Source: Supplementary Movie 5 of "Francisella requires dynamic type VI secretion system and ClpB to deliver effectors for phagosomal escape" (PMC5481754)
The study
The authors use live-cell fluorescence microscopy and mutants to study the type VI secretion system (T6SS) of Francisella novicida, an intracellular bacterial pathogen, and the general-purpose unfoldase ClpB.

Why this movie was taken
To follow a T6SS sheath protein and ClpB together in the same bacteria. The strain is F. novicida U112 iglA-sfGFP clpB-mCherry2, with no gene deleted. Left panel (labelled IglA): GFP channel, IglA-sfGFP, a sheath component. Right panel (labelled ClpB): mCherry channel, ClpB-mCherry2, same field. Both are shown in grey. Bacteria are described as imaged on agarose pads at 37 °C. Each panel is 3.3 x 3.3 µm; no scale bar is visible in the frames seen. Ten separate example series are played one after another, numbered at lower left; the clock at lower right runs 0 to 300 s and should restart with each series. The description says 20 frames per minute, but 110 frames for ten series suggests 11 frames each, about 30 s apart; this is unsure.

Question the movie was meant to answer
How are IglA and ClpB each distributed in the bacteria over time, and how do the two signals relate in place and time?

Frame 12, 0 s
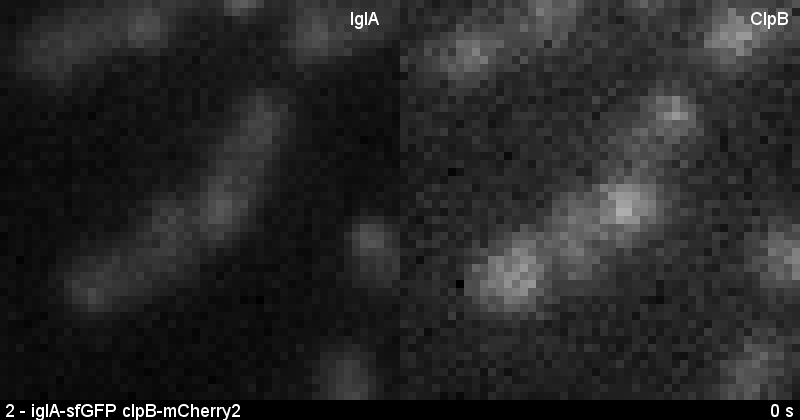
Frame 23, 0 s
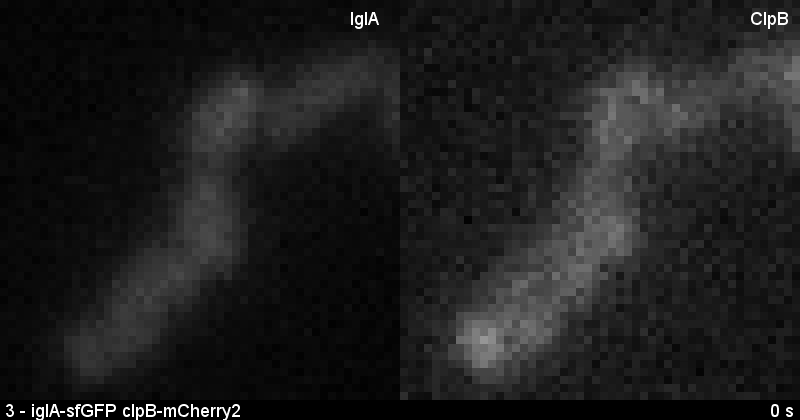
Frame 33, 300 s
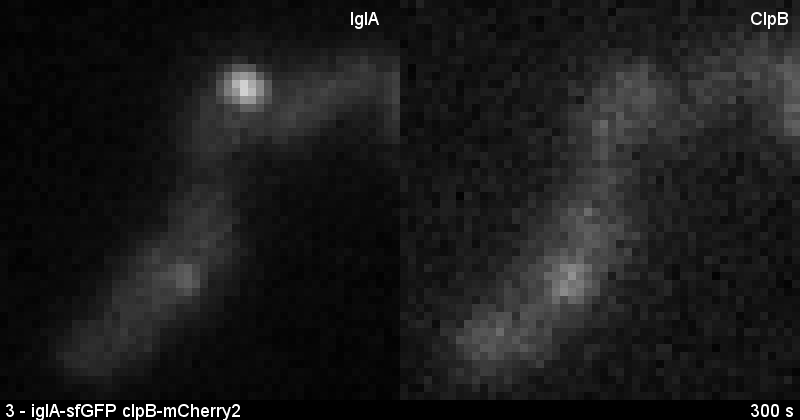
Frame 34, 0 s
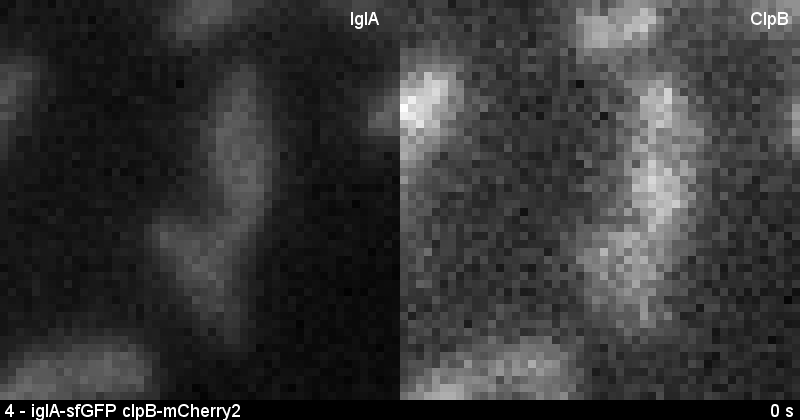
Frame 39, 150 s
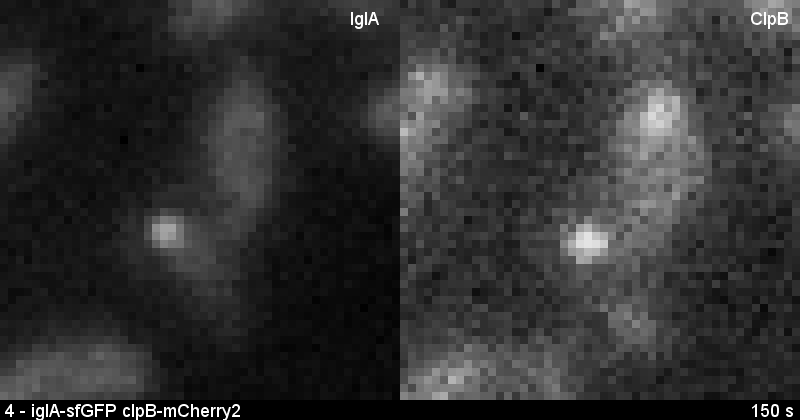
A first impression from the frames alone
ClpB ignores the assembled, elongated sheath and appears on it in the 30 s step in which the sheath shortens. Seen: an elongated IglA structure drains the cytoplasm while ClpB has no stable matching focus. In the next frame IglA is rounder and ClpB is concentrated on it. The order repeats in several independent cells, so IglA abundance alone does not recruit ClpB. Established: ClpV in other species binds sites exposed by contraction. Inference: a general-purpose unfoldase without a dedicated T6SS role reads the same kind of conformational signal here. Tilting could mimic shortening, and 30 s steps cannot order contraction and binding.

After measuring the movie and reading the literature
ClpB joins the secretion sheath only after contraction
In Francisella novicida the recycling protein ClpB mostly stays spread through the cell while the secretion sheath is long, and gathers on it within about a minute of it shortening, as the source paper already reports.

Francisella has no ClpV, the unfoldase that other bacteria use to take apart a fired type VI sheath. The first reader noticed that the general unfoldase ClpB ignores the long sheath and appears on it when it shortens. The order is real in the sheaths I could measure; its cause is not tested by any movie here, because there is no locked sheath, no fast two-colour imaging and no binding assay.

I followed IglA foci and fitted their length. Ten sheaths in nine series pass through a clear long phase. At their longest, ClpB exceeds cell background in 1 of 10; one frame later in 7 of 10; two frames later in 10 of 10 (p=0.002). It then fades as IglA disperses. At matched IglA contrast, foci before shortening carry about a third of the ClpB seen a minute after it, so bleed-through or the mere amount of IglA fails. Tilting is unlikely as a general account: the paper's 3 s kymographs show abrupt contraction.

Three sheaths go against 'in the same 30 s step'. In series 5 and 8 a short, peak-bright sheath is bare of ClpB for one frame, and the upper sheath of series 3 stays weakly loaded. This suggests a delay of the order of 10 s, but partial contraction cannot be excluded. I tested whether loading limits disassembly; it did not correlate (rho -0.09, n=10).

Movie 3, same strain, agrees: in 16 elongated sheaths ClpB is detected in 4 at the longest frame, 14 a frame later and 15 after two, and rises in 14. The 4 early ones mean 'ignores' should read 'mostly lacks'. Displaced positions gave 1 hit in 32. The pdpB mutant lacks ClpB transients, which shows dependence on a working system, not on contraction. Macrophage examples agree by eye only. clpB mutants contract and keep their sheaths, so ClpB acts after contraction.

Recruitment by the contracted state is the best account. Exposure of a site on IglB is inference; PMC7182274 discusses that idea and says direct ClpB-IglB evidence is lacking. V. cholerae supports it by analogy (PMC5797969).

This is not new. The abstract, movie titles and Fig. 3c of the source paper state and show it. What remains is an aligned time course, a matched-brightness control and a weak hint of delay. I score it low.

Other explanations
(1) Completed assembly, sheath age or loss of baseplate/tube recruits ClpB rather than sheath conformation: not separable here, because contraction follows completion at once. Against by analogy only: V. cholerae non-contractile VipB-D333A sheaths are stable for over an hour with ClpV present (PMC5797969). About 15%. (2) Tilting mimics shortening: the paper's 3 s kymographs show abrupt contraction in 3 of 3 wild-type examples (Supplementary Fig. 1a) and one clpB-deleted example (Fig. 3b); in the movie, shortening came with brighter IglA foci in 10/10. Below 3%; individual tilted sheaths not excluded. (3) Bleed-through or IglA amount: against, matched-contrast test, bare peak-bright sheaths s4 f36, s5 f51, s8 f81, and a shifted-position null with 1 hit in 32 in Movie 3. Below 2%. (4) ClpB drives shortening: against, clpB mutants contract. Below 2%. (5) Weak ClpB spread along the long sheath: wide window found none in Movie 5, but 4/16 in Movie 3 had early signal, so sub-threshold binding remains possible. About 10%. (These overlap and need not sum to one.)

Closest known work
Nearest: PMC5481754, the source (opened): same strain, movies and conclusion; what is left as new is only the aligned time course, the matched-brightness control and a weak hint of delay. PMC7182274 (opened): cites the co-localization, discusses exposure of the N-terminal unfoldase-binding part on contraction, and states there is no direct evidence of a ClpB-IglB interaction; the first reader's inference is thus already in print as a hypothesis. PMC6063899 (opened): restates the co-localization; clpB mutants of LVS and SCHU S4 are defective in secretion. PMC5797969 (opened): V. cholerae extended and non-contractile sheaths stable despite ClpV; different unfoldase and species. PMC4239648 (abstract only): ClpV disassembles contracted sheath. PMC3557511 and PMC3527127 could not be opened, so whether a ClpV delay is published was not checked.

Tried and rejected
ClpB amount as a limit on disassembly: no correlation (rho -0.09; without s3 upper -0.50, p=0.17, opposite sign). Small search window without channel offset missed ClpB, replaced by per-series offsets (chosen from ClpB-bright frames) plus a wide-window check. Raw focus counts in Movie 3 were mostly phase texture, replaced by change from the temporal median. Movie 3 onset test: of 34 sheath onsets ClpB followed by 1-3 frames in 29, 0 frames in 2, one frame early in 1, 4 frames in 1, never in 1; this measures delay from sheath onset, not from contraction, hence the later length-based test on 16. Template matching of Movie 5 crops to Movie 3 was ambiguous (best 0.78). s4, s5b, s5c, s7b were left out of the average (no clear long phase or too few frames); s4, s5b and s7b gained ClpB late, s5c had none before its series ended. Movie 6 could not be tracked.

